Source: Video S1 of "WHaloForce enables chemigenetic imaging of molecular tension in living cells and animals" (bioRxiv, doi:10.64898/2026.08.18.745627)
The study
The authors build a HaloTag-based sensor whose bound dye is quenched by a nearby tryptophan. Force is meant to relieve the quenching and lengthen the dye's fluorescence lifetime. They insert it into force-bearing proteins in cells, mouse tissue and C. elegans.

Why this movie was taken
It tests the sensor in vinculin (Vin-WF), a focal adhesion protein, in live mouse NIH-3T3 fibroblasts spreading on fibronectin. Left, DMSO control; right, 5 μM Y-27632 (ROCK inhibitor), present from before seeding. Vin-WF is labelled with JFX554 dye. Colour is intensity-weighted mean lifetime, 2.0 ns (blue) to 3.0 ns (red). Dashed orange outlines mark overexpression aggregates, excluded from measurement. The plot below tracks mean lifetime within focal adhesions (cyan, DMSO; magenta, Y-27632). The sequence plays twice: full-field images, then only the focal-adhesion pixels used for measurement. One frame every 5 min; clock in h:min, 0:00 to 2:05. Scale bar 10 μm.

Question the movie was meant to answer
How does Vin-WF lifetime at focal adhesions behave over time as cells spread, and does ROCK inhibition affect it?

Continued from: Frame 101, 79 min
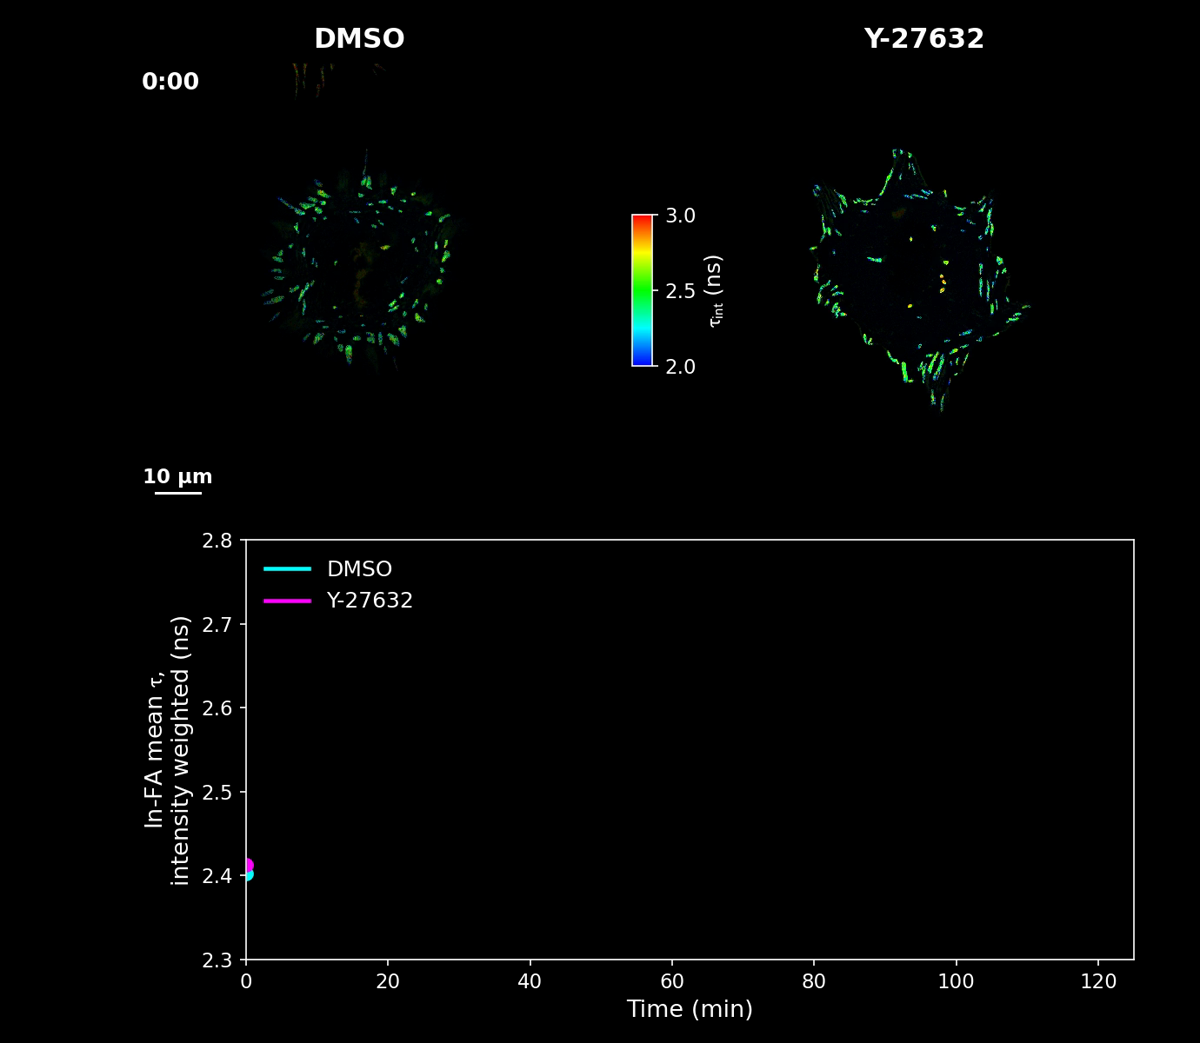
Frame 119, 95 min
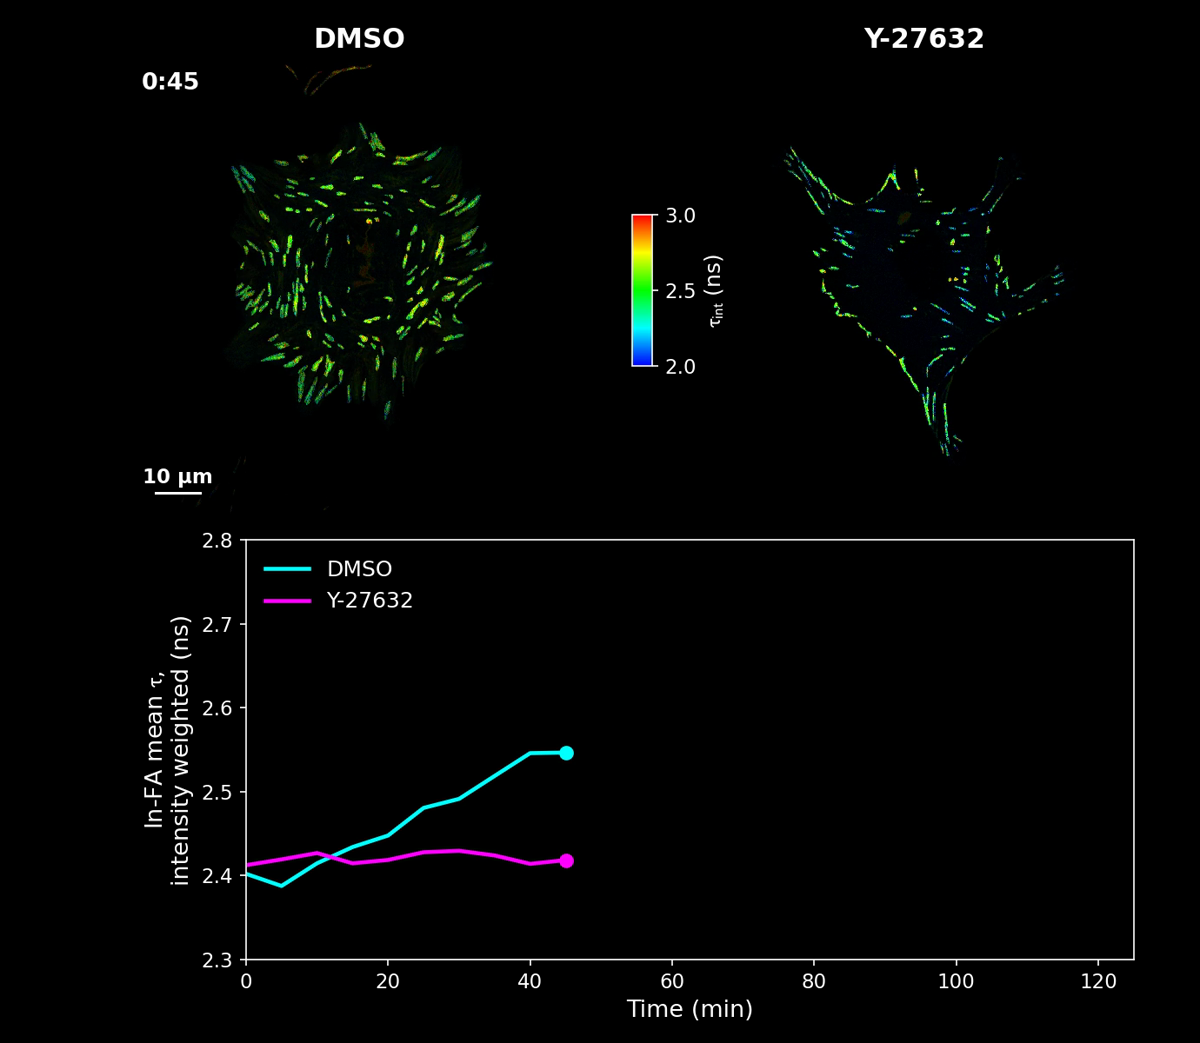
The DMSO fibroblast is lengthening Vin-WF lifetime across its adhesion population while adding new adhesions, probably as vinculin takes more load. By 0:45, its initial ring has become several tiers from cell edge to nucleus, and measured adhesion area has grown roughly fourfold. Most plaques behind the margin read about 2.5–2.7 ns, so the rise to 2.55 ns is not driven by a few outliers. It survives subtraction of the diffuse signal beside each plaque, so dilution alone does not explain it, although that diffuse signal has lengthened as well. Several outermost streaks, especially at one corner, still read shorter, near 2.4 ns. They are probably younger adhesions whose vinculin is not yet fully engaged with contractile actin, although fainter plaques are also more easily diluted by unloaded vinculin.

The inhibited fibroblast's flat mean, near 2.42 ns, hides a spatial split. Adhesions along one concave edge read about 2.5–2.6 ns, while most streaks beneath its body read 2.2–2.4 ns. Edge vinculin may bear residual tension, since in U2OS cells 5 μM Y-27632 lowers traction without abolishing it (PMC3726642), but thicker cytoplasm over the central adhesions could also lower their lifetimes. As these short-lived central plaques accumulate, they may offset any gain at the edge.

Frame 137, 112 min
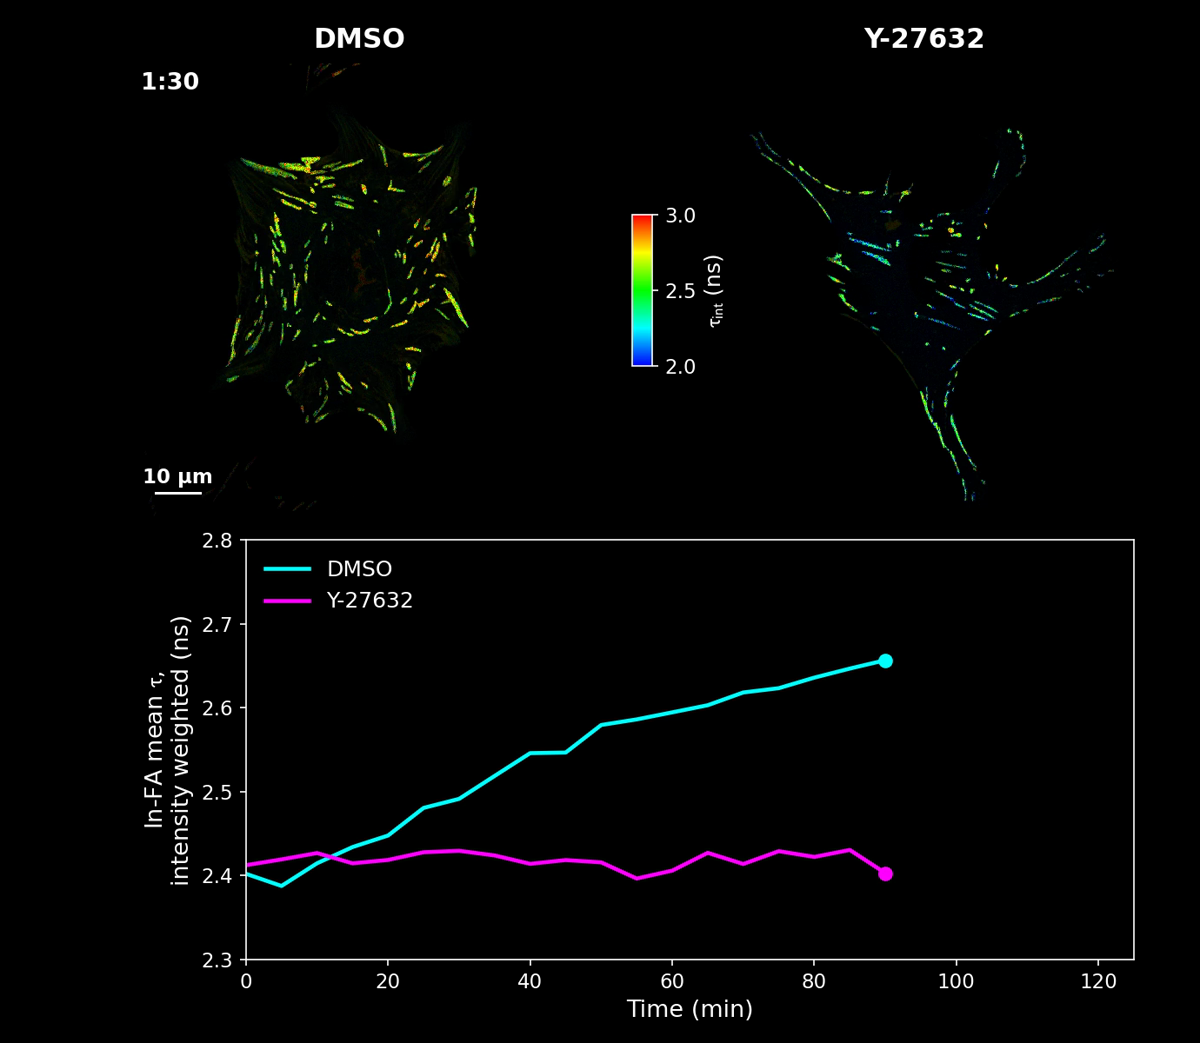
The DMSO fibroblast is pruning adhesions while vinculin in the survivors reads longer, probably as contractile actin bundles align between its anchor points. Measured plaques fall from about 140 to 105, mostly by thinning of the tiers inside the margin. Typical plaque length stays near 2.6 μm, with a few longer streaks along the inward-curving edges. The mask leaves out fans of fine streaks at the corners that the unmasked pass still shows, so it understates how much vinculin the corners hold. Outermost plaques that read about 2.4 ns at 0:45 have been replaced or lengthened to about 2.6 ns, which fits young adhesions engaging contractile actin. Inner plaques read longer too, so the rise from 2.55 to 2.66 ns reflects more than a shift to the corners, though loss of weaker plaques may contribute.

The ROCK-inhibited fibroblast also builds longer adhesions, as central streaks lengthen into parallel rows. Those beneath thick cytoplasm read about 2.2–2.3 ns, whereas those beneath the nucleus, where diffuse vinculin is dim, read nearer 2.5 ns, so dilution probably explains part of the low central readings. Elongation with low tension fits U2OS cells, where adhesions still elongate at 5 μM Y-27632 (PMC3726642). The long-lived Vin-WF along one concave edge drops out of the measured set at 1:30, although the unmasked pass shows it still in place near 2.6 ns. The flat 2.40–2.43 ns is consistent with progressive loading needing ROCK.

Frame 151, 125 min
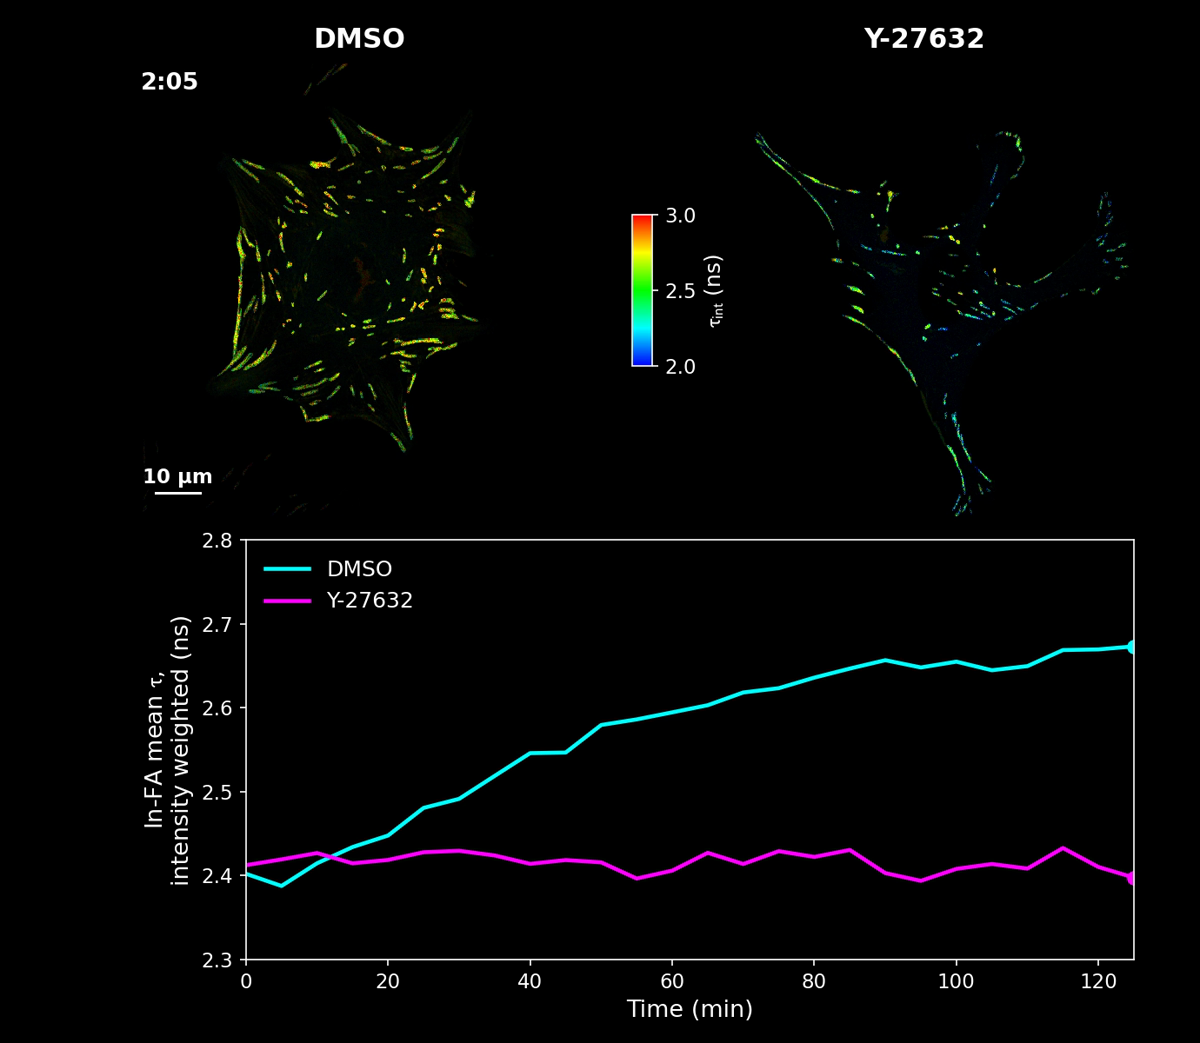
The DMSO fibroblast now holds vinculin load nearly steady while replacing the adhesions that carry it. Its mean stays at 2.65–2.67 ns even as a new point forms on one side and long streaks build along an inward-curving edge. Nearly all plaques now average about 2.6–2.8 ns, so the lengthening is shared rather than concentrated. A few at the corner tips read slightly shorter, about 2.5–2.6 ns, as expected if young adhesions are still being loaded, although their thin signal is also easily diluted. Adhesions close to the nucleus thin further, but many short, long-lifetime plaques remain inside the margin.

The ROCK-inhibited fibroblast still builds adhesions, and two process tips splay into fans of small plaques, mostly near 2.1–2.4 ns. Its central rows break into shorter pieces and its measured adhesion area falls, which fits the faster adhesion disassembly reported at this drug dose in U2OS cells (PMC3726642). Streaks along one concave flank still read about 2.5–2.6 ns, possibly under residual tension. The mean ends near 2.40 ns, where it began. In this pair, spreading continues when ROCK is inhibited, but the progressive lifetime rise does not, fitting ROCK-dependent vinculin loading.

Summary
Fibroblasts hold fibronectin through integrins, which talin and vinculin couple to actin. Myosin II, promoted by ROCK, pulls on that actin, so vinculin should carry load as the cell spreads and tenses. At 0:00 both cells already have adhesions with nearly equal mean Vin-WF lifetimes (2.40 ns DMSO, 2.41 ns Y-27632).

The DMSO fibroblast spreads in all directions from a ring of radial plaques, gaining about 60% in area by 0:20 and little after 0:45, when tiers of adhesions run from edge to nucleus. After a small dip at 0:05, its adhesion lifetime climbs to 2.55 ns by 0:40, 2.58 ns by 0:50 and about 2.66 ns by 1:30, then nearly plateaus, ending near 2.67 ns. Meanwhile the cell becomes polygonal, with inward-curving edges and long streaks near its corners, probably as contraction and anchorage approach balance. Its diffuse Vin-WF lengthens in parallel, from about 2.09 to 2.39 ns, and its excluded aggregate from about 2.69 to 2.82 ns.

The ROCK-inhibited fibroblast extends long processes, enlarges by about a quarter and keeps remodelling adhesions, yet its adhesion mean stays at 2.39–2.43 ns and its diffuse Vin-WF near 2.06 ns.

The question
Vin-WF lifetime at adhesions rises as the DMSO cell spreads, fastest before about 0:50, then levels off after 1:30. With Y-27632 it does not rise, so the gap grows from almost nothing at 0:00 to about 0.13 ns at 0:45 and 0.27 ns at 2:05. The masked frames show that the whole DMSO plaque population shares the increase, and most of it remains after the neighbouring diffuse signal is subtracted.

The movie answers the question clearly for this pair of cells. It does not show that the rise is specific to adhesion tension, because diffuse vinculin and an aggregate lengthen in the same DMSO cell. It shows one cell per condition and no force-insensitive sensor. ROCK-dependent vinculin loading is still the likeliest main cause, since FRET sensors also report less vinculin load after Y-27632, at 25 μM (PMC6053308). At 5 μM, U2OS cells keep some traction (PMC3726642), so this cell may not be fully relaxed.

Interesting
1. In the DMSO cell, Vin-WF between adhesions lengthens about as much as in adhesions (roughly 0.30 and 0.27 ns). Fine adhesions or actin-bound vinculin may fill the cell, or the dye's surroundings may change. The aggregate's smaller rise favours at least some of the second. I am fairly sure of the pattern, less of the cause. A vinculin sensor lacking the quenching tryptophan, imaged through the same spreading, would separate them.

2. In the inhibited cell, one concave flank keeps adhesions near 2.5–2.6 ns, while central streaks under thick cytoplasm read about 2.2–2.3 ns and those under the nucleus, where diffuse vinculin is dim, nearer 2.5 ns. Dilution therefore probably explains part of the contrast, with residual myosin tension at the edge another candidate. Confidence is moderate. Higher drug doses or cutting the edge with a laser, with thickness-matched background subtraction, would test it.

3. The outermost DMSO corner plaques read shorter than those behind them, by about 0.15 ns at 0:45 and under 0.1 ns at 2:05, although FRET sensors place the highest vinculin load in the cell periphery (PMC6053308). Young tip adhesions may still be gaining load. Confidence is low to moderate. Tracking single adhesions from birth alongside actin, matched for vinculin intensity, would test it.

